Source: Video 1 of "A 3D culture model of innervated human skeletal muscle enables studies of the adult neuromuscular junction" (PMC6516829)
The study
The authors grow human skeletal muscle tissue in a dish from primary muscle progenitors (95% CD56+ myoblasts, 5% fibroblast-like cells) taken from surgical biopsies. The cells are seeded in a fibrin/Geltrex gel in a silicone (PDMS) channel, anchored at each end to Velcro hooks that act as artificial tendons, and differentiated. They compare these tissues with flat cultures and, in other experiments, add motor neurons.

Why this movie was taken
It is part of the basic functional description of the 3D muscle tissue. It joins four bright-field clips, apparently of muscle-only tissues, after 10–12 days of culture: no applied stimulus, electrical stimulation at 1 Hz, electrical stimulation at 20 Hz, and 10 µM acetylcholine. Text in the frame names the condition; the first clip is the unstimulated one and the last is acetylcholine. There is no fluorescent marker. The caption says the clips play in real time; frame interval and scale are not given for this movie, and the clips may show different tissues or fields.

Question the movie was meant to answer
Does the tissue move in each condition, and if so, how does the movement differ between conditions?

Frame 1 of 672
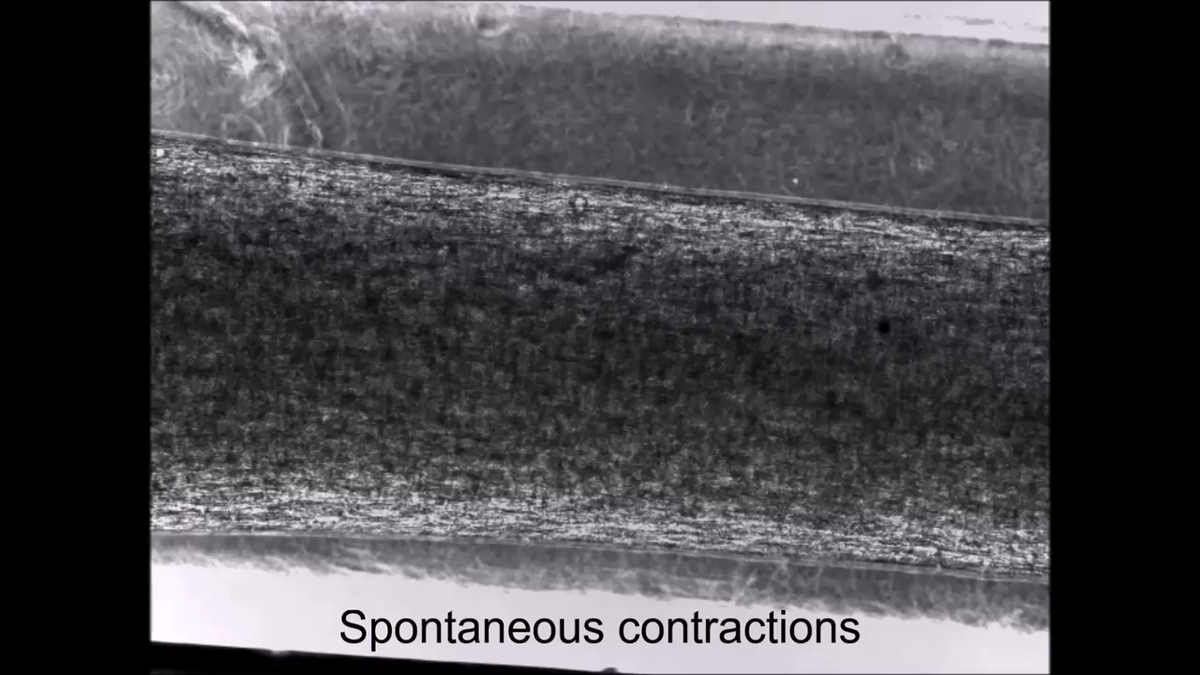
This is a strip of human muscle built from biopsy-derived myoblasts, which, in such gels, fuse into multinucleated myotubes while remodelling and compacting the fibrin/Geltrex around them. The Velcro anchors, outside this view, hold the strip at both ends, and the resulting passive tension probably guides the cells to line up along its length. The fine streaks running lengthwise, clearest at the thinner margins, fit that alignment; the core is so thick that it blocks most of the transmitted light, so single myotubes and sarcomeres cannot be resolved. The tissue has a smooth, taut edge against the paler material flanking it, probably the channel floor or wall, as expected of a compacted, load-bearing strip.

In skeletal muscle, depolarisation is sensed by the voltage sensor in the membrane, which opens ryanodine receptors; calcium leaves the sarcoplasmic reticulum, binds troponin and lets myosin pull on actin. The clips probe this chain from different entry points: no stimulus, imposed depolarisation at 1 and 20 Hz, and acetylcholine acting on nicotinic receptors without a nerve.

The tissue is now in the unstimulated condition, labelled "Spontaneous contractions". A single frame gives its resting architecture at best; whether any myotubes fire on their own must come from movement in later frames.

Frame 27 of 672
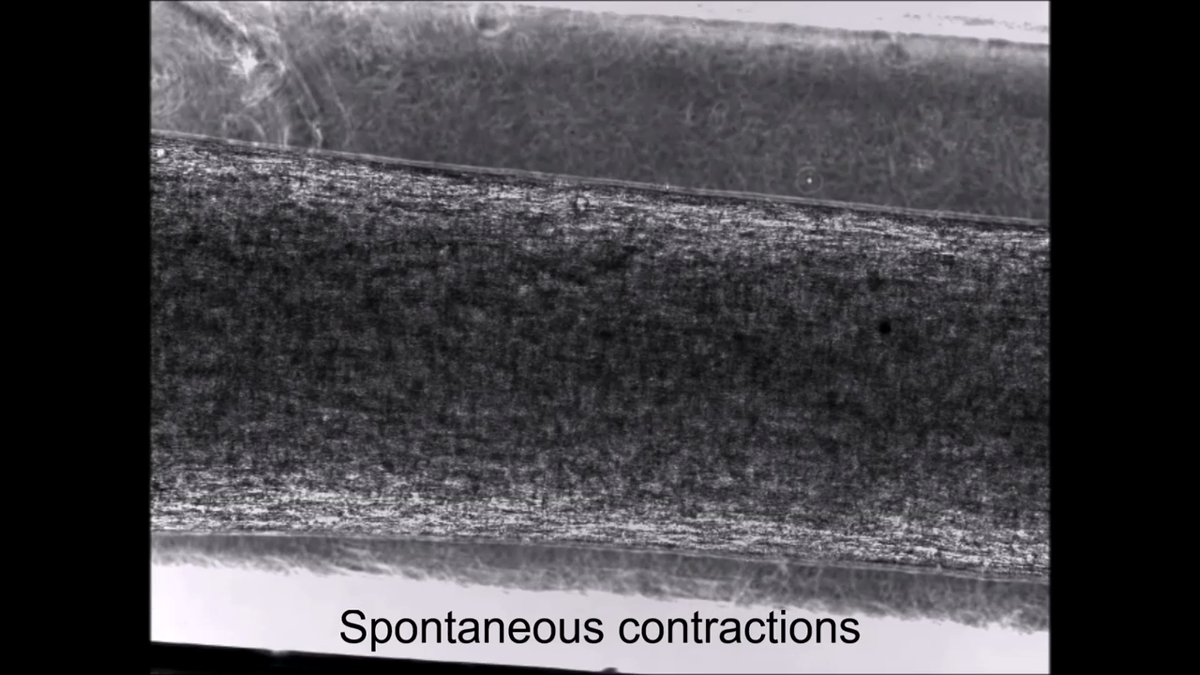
The muscle strip is already making tiny unprompted movements. The streaked margin beside the drifting particle slides back along the strip over the first ten frames or so, holds, then jerks lengthwise the other way within two frames at about frame 20 and creeps back again. The core follows more weakly and the whole strip shifts slightly sideways at the same moment, while the paler floor beside it does not move. The jerk is only about 0.3% of the strip's width, easily missed by eye, but its quick onset and slower return are those of a twitch. The particle in the medium keeps gliding at a nearly even pace, so the strip is not simply being swept along.

Most likely a small group of myotubes near this margin reached threshold without a nerve or electrode. Two-dimensional human myotubes typically stay quiet without nerve or pacing (PMC7909653), but human muscle bundles grown in three dimensions start to twitch spontaneously within days of differentiation (PMC4337710). Because a few active fibres must drag inactive neighbours and a matrix anchored at both ends, they barely move the strip.

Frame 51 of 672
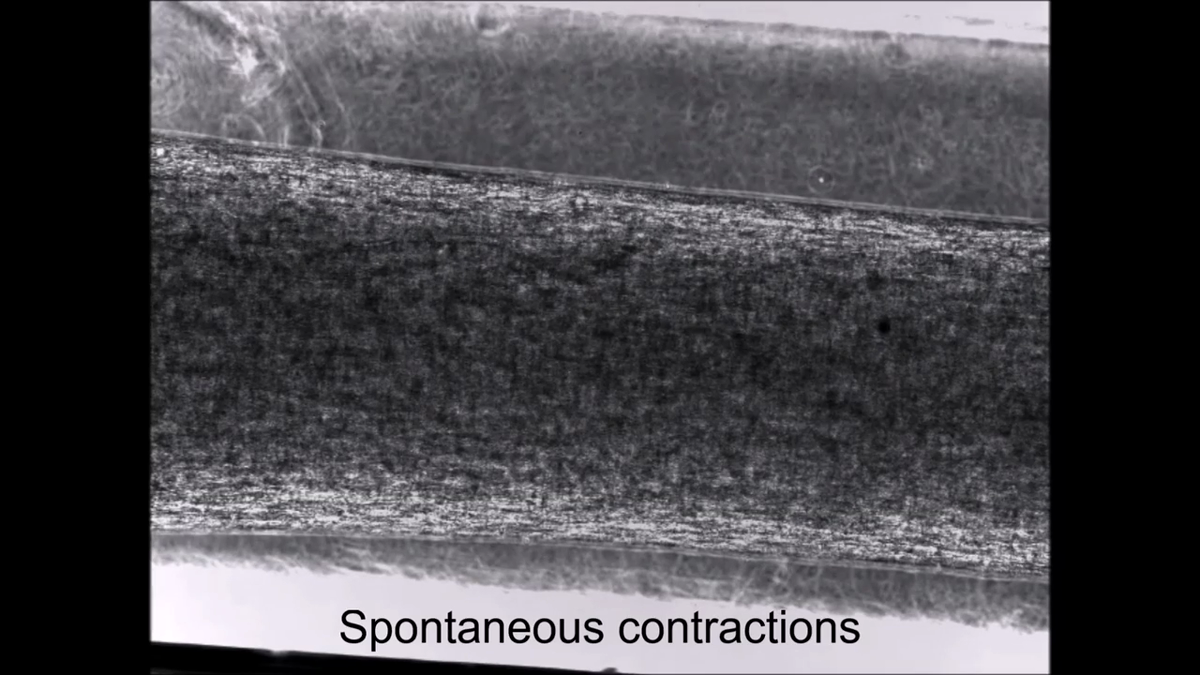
The strip twitches twice more on its own. Its active margin jerks lengthwise by a fraction of a percent of the strip's width at about frame 37 and again at about frame 50, each time returning more slowly than it moved. Core and opposite margin shift less lengthwise, and the floor beside the strip stays put.

The jerks now come about every 15 frames, roughly twice a second if playback is at ordinary video rate, so some myotubes are firing repeatedly and fairly regularly. Skeletal muscle has no dedicated pacemaker, but fibres deprived of a nerve can fire by themselves when voltage-gated sodium channels activate spontaneously, as in denervated muscle (PMC4273590); something similar probably happens here. The small size argues that only a minority fires, since twitching of the whole strip together should pull much harder. It does not show how strong the tissue can be: the stimulated clips must test what full recruitment produces.

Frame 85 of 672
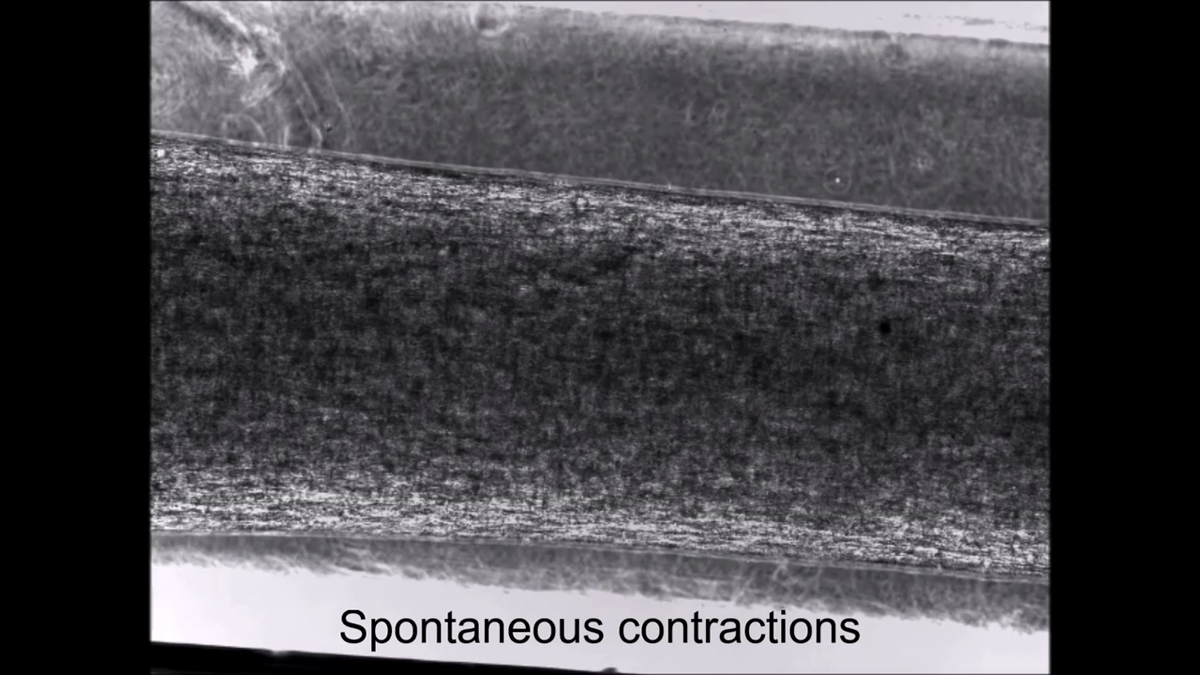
The unprompted twitching goes on, and two rhythms can now be told apart. The active margin jerks lengthwise at about frames 51, 67 and, more weakly, 80, while the whole strip, both margins included, sways slightly sideways and back over about 20 frames. The lengthwise jerks are strongest at the one margin and weaker in the core, and the floor beside the strip does not share either movement.

A single vibration or a tilt of the dish should move the strip with one rhythm. Separate rhythms, and separate amounts in different parts, fit several groups of myotubes firing independently: superficial ones near this margin pulling lengthwise, and others, perhaps out of view, tugging the strip sideways. Skeletal myotubes mostly lack the electrical coupling that makes heart cells beat together, so unsynchronised firing is expected. Such pulls would partly cancel, which helps to explain why the total displacement is so small.

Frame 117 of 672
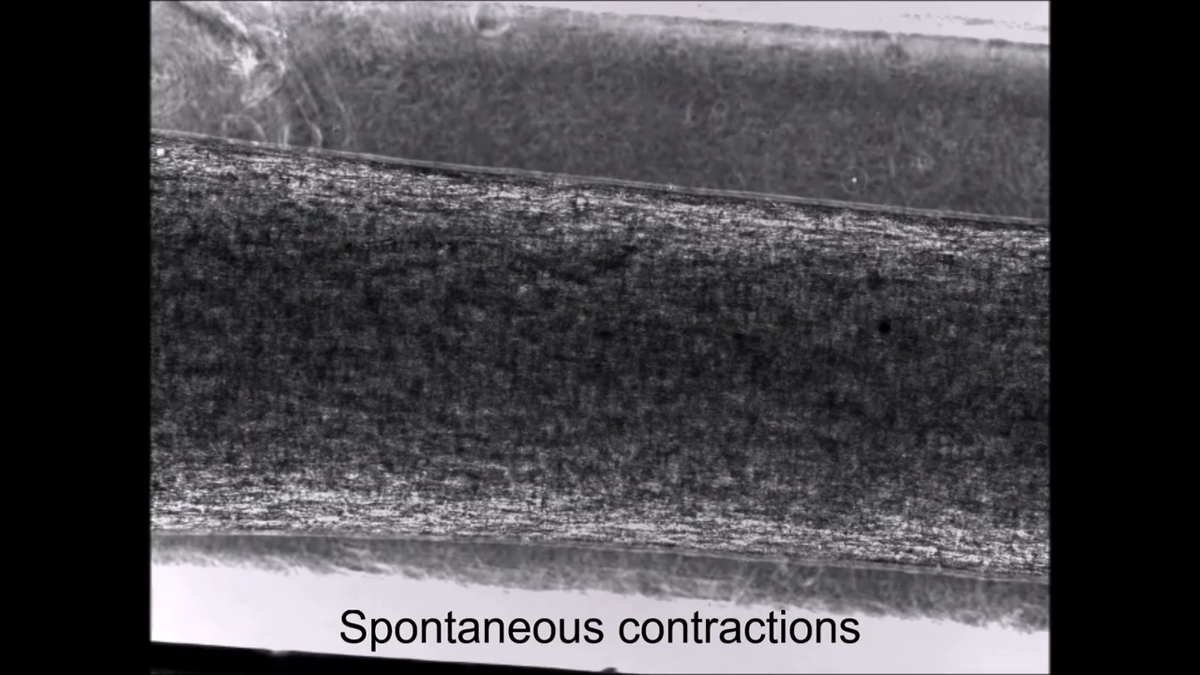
The strip keeps up its small unprompted twitches. The active margin jerks lengthwise at about frames 93 and 105 and begins another at the end, while the sideways sway of the whole strip continues more slowly. The jerks are no larger than before, so firing is not spreading to more of the tissue.

The strip returns each time to nearly the same place, and its margins show no slow build-up of tension. The active myotubes therefore probably clear their calcium between twitches, with no sign of a contracture from calcium leaking into the fibres. Particles beside the tissue drift past at a nearly even pace, so the medium flows slowly and is not shaking the strip. Most myotubes are probably still silent at any one moment, and weak activity in the opaque core could add to what is seen.

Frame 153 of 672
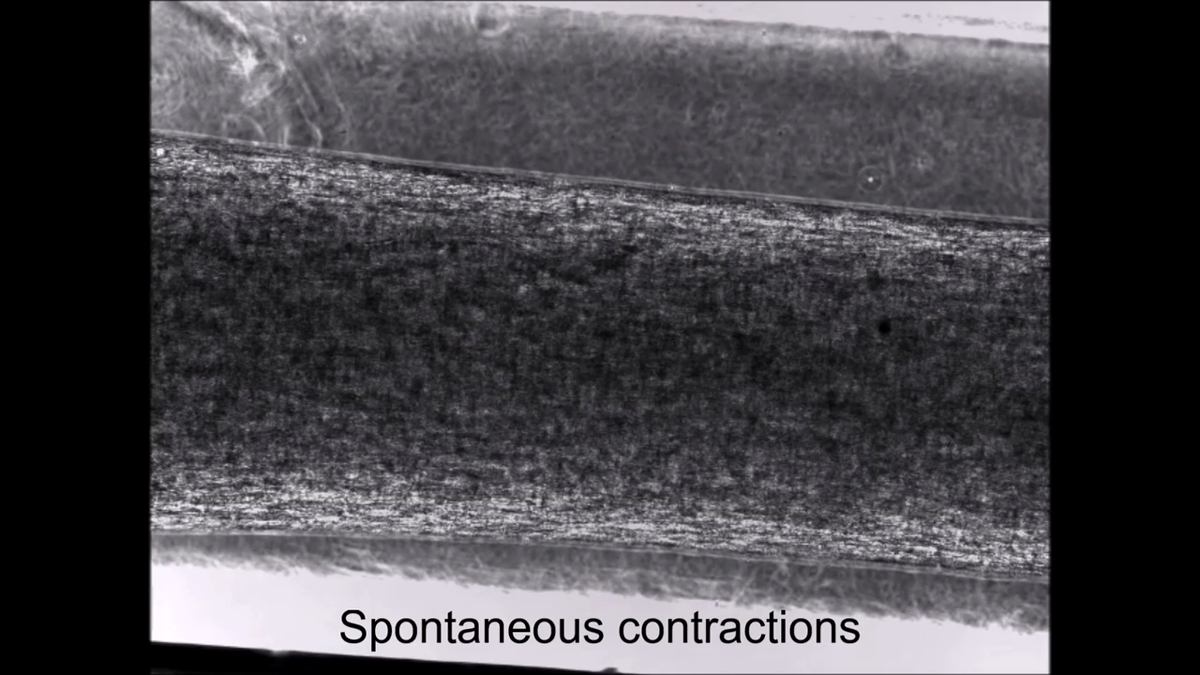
The margin of the strip twitches about three more times, at roughly frames 119, 132 and 144, again with fast lengthwise jerks and slower returns of a few tenths of a percent of the strip's width. The spacing is now about 12 frames, slightly shorter than earlier, and the sideways sway of the whole strip persists with its longer period.

If these are muscle-only tissues, no motor nerve is releasing acetylcholine, so the drive is probably within the myotubes: membranes resting close enough to threshold for sodium channels to fire them repeatedly. The label therefore fits what the tissue does, although the contractions are weak and uncoordinated. They show that at least some myotubes can couple excitation to contraction before any stimulus is applied; how many more can be recruited is left to the electrodes and to acetylcholine.

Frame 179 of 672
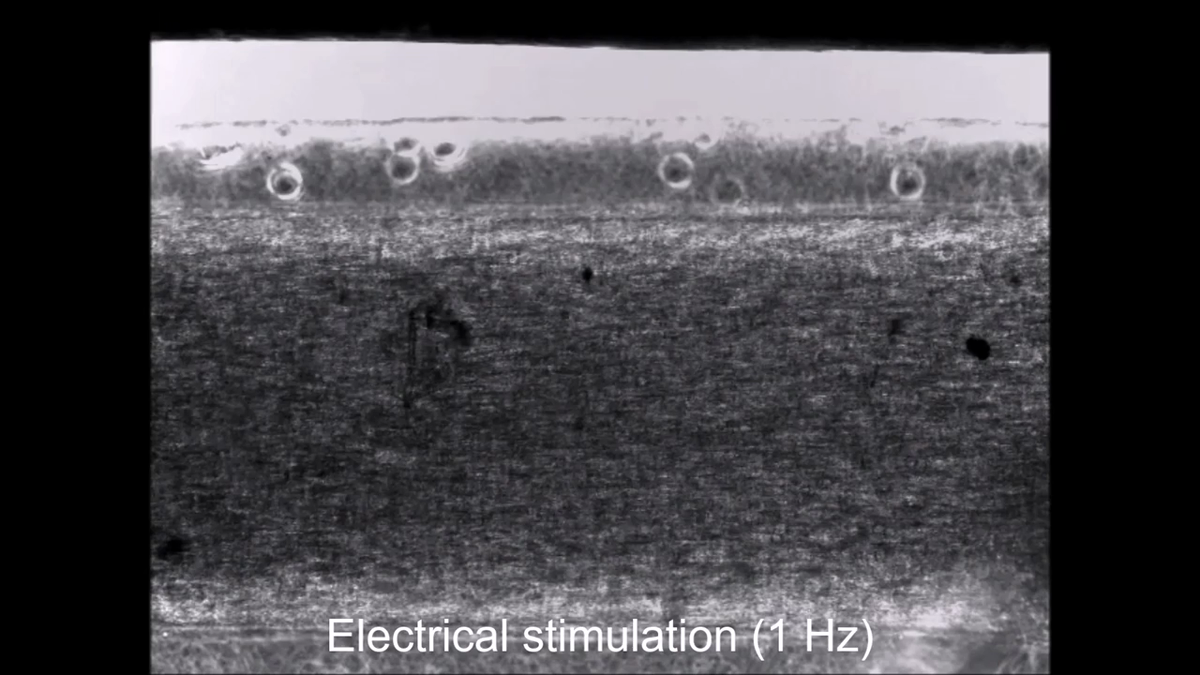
The first strip twitches weakly on its own to the end of the unstimulated clip, with margin jerks at about frames 155 and 168. The movie then cuts to a 1 Hz electrical stimulation clip showing a different field and possibly a different tissue; the changed outline is therefore not a response to the pulses.

This strip also carries fine lengthwise streaks, here visible across much of its width, consistent with myotubes aligned along the axis of tension. Its dark specks are probably debris or dead cells held in the tissue, and should report its displacement. One frame cannot show whether it is twitching.

An effective pulse bypasses the missing nerve by depolarising many myotubes at once. In skeletal muscle a twitch usually lasts a fraction of a second, as SERCA pumps return calcium to the sarcoplasmic reticulum, so competent myotubes should shorten and relax separately with each pulse, in step with one another instead of in the scattered groups of the first clip.

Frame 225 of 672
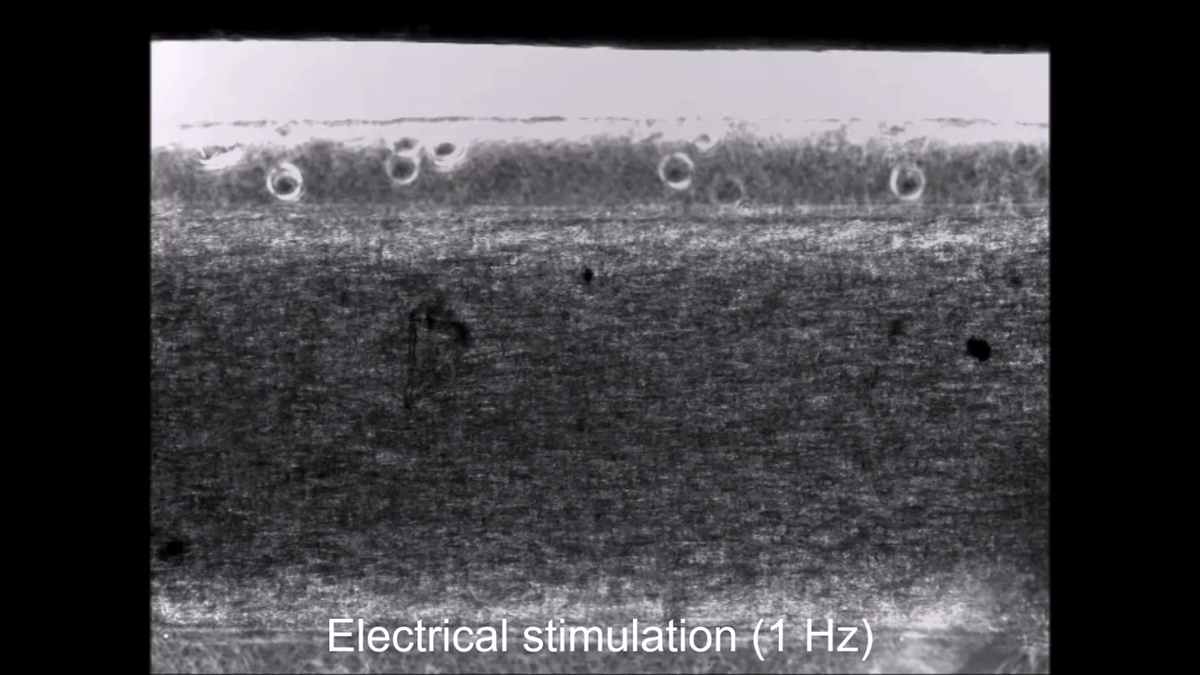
Under 1 Hz stimulation this strip twitches: its specks and lengthwise streaks together shift a short distance sideways and about two-thirds as far lengthwise, then return to rest. The ringed bodies just outside the strip stay put, so the tissue itself is moving rather than the whole field. It begins slightly displaced, finishes relaxing, is jerked away again at about frame 192, and has recovered by about frame 220, which fits separate pulses, although too little is covered to establish their rhythm.

The movement, about 1.5% of the strip's width, is several times larger than the unprompted jerks of the first clip and is shared by the whole visible tissue, which suggests many myotubes firing together. Each pulse probably triggers voltage-gated calcium release and crossbridge cycling, and SERCA then clears the calcium before the next one. With both ends anchored, contraction is nearly isometric, so force appears mainly as small displacement, and a sideways bow could reflect uneven pull across the strip.

At least in this tissue, excitation–contraction coupling appears to work in many myotubes. If the two tissues are comparable, the first strip lacked synchrony rather than the ability to contract.

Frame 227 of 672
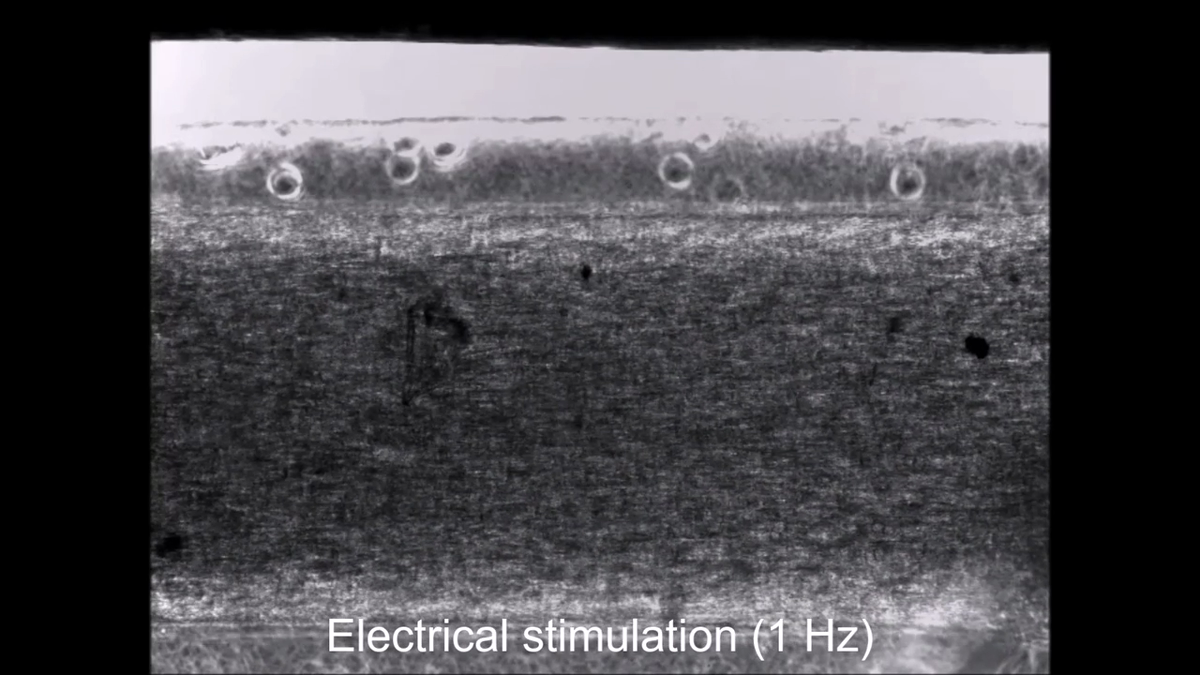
The myotubes have begun another twitch. Starting from the rest position reached in the last note, the strip jumps within two frames toward the margin with the ringed bodies and somewhat less along its own axis. The ringed bodies stay put, so this is tissue movement and not a stage shift. If the clip plays at an ordinary video rate, this part of the rise takes less than about a tenth of a second. That is far too fast for matrix creep and fits an action potential releasing calcium from the sarcoplasmic reticulum and crossbridges attaching.

The specks at both ends of the field and in between all move the same way by similar amounts, and their spacing along the strip barely changes. This piece of tissue is therefore mostly carried along, with no measurable local shortening. That fits near-isometric contraction between anchors, with force passed through the linked myotubes and matrix, probably pulling slightly harder toward one end and side. The twitch may still be rising, and relaxation has not yet been seen.

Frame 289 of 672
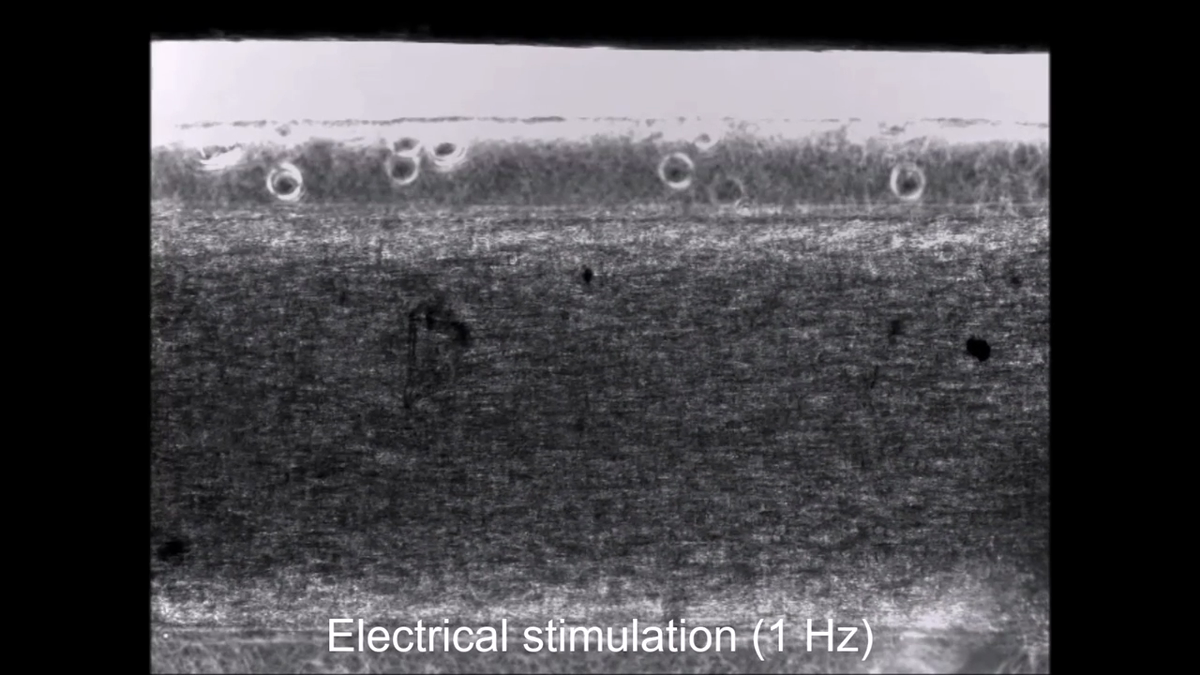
The myotubes complete the twitch that had just begun, then fire and relax once more, so each contraction has almost ended before the next starts. The specks go on moving until about frame 231, are halfway back by about 240 and at rest by about 253. They jump again at about frame 258, some 32 frames after the first rise, to nearly the same displaced position, and are back near rest at the end. The ringed bodies outside the strip do not move.

The return takes several times longer than the rise. Slow relaxation fits skeletal muscle, where release through ryanodine receptors is abrupt but SERCA must pump the calcium back and crossbridges must detach; elastic matrix and anchors probably help pull the strip back. In similar human muscle bundles, twitches run about twofold slower than in adult muscle (PMC4337710), which suggests immature fibres. The nearly full return shows no clear summation of twitches at this rate, and the similar amplitude suggests a repeatable group of myotubes responding, without obvious fatigue. The spacing is close to one second at an ordinary video rate, as expected for one contraction per pulse.

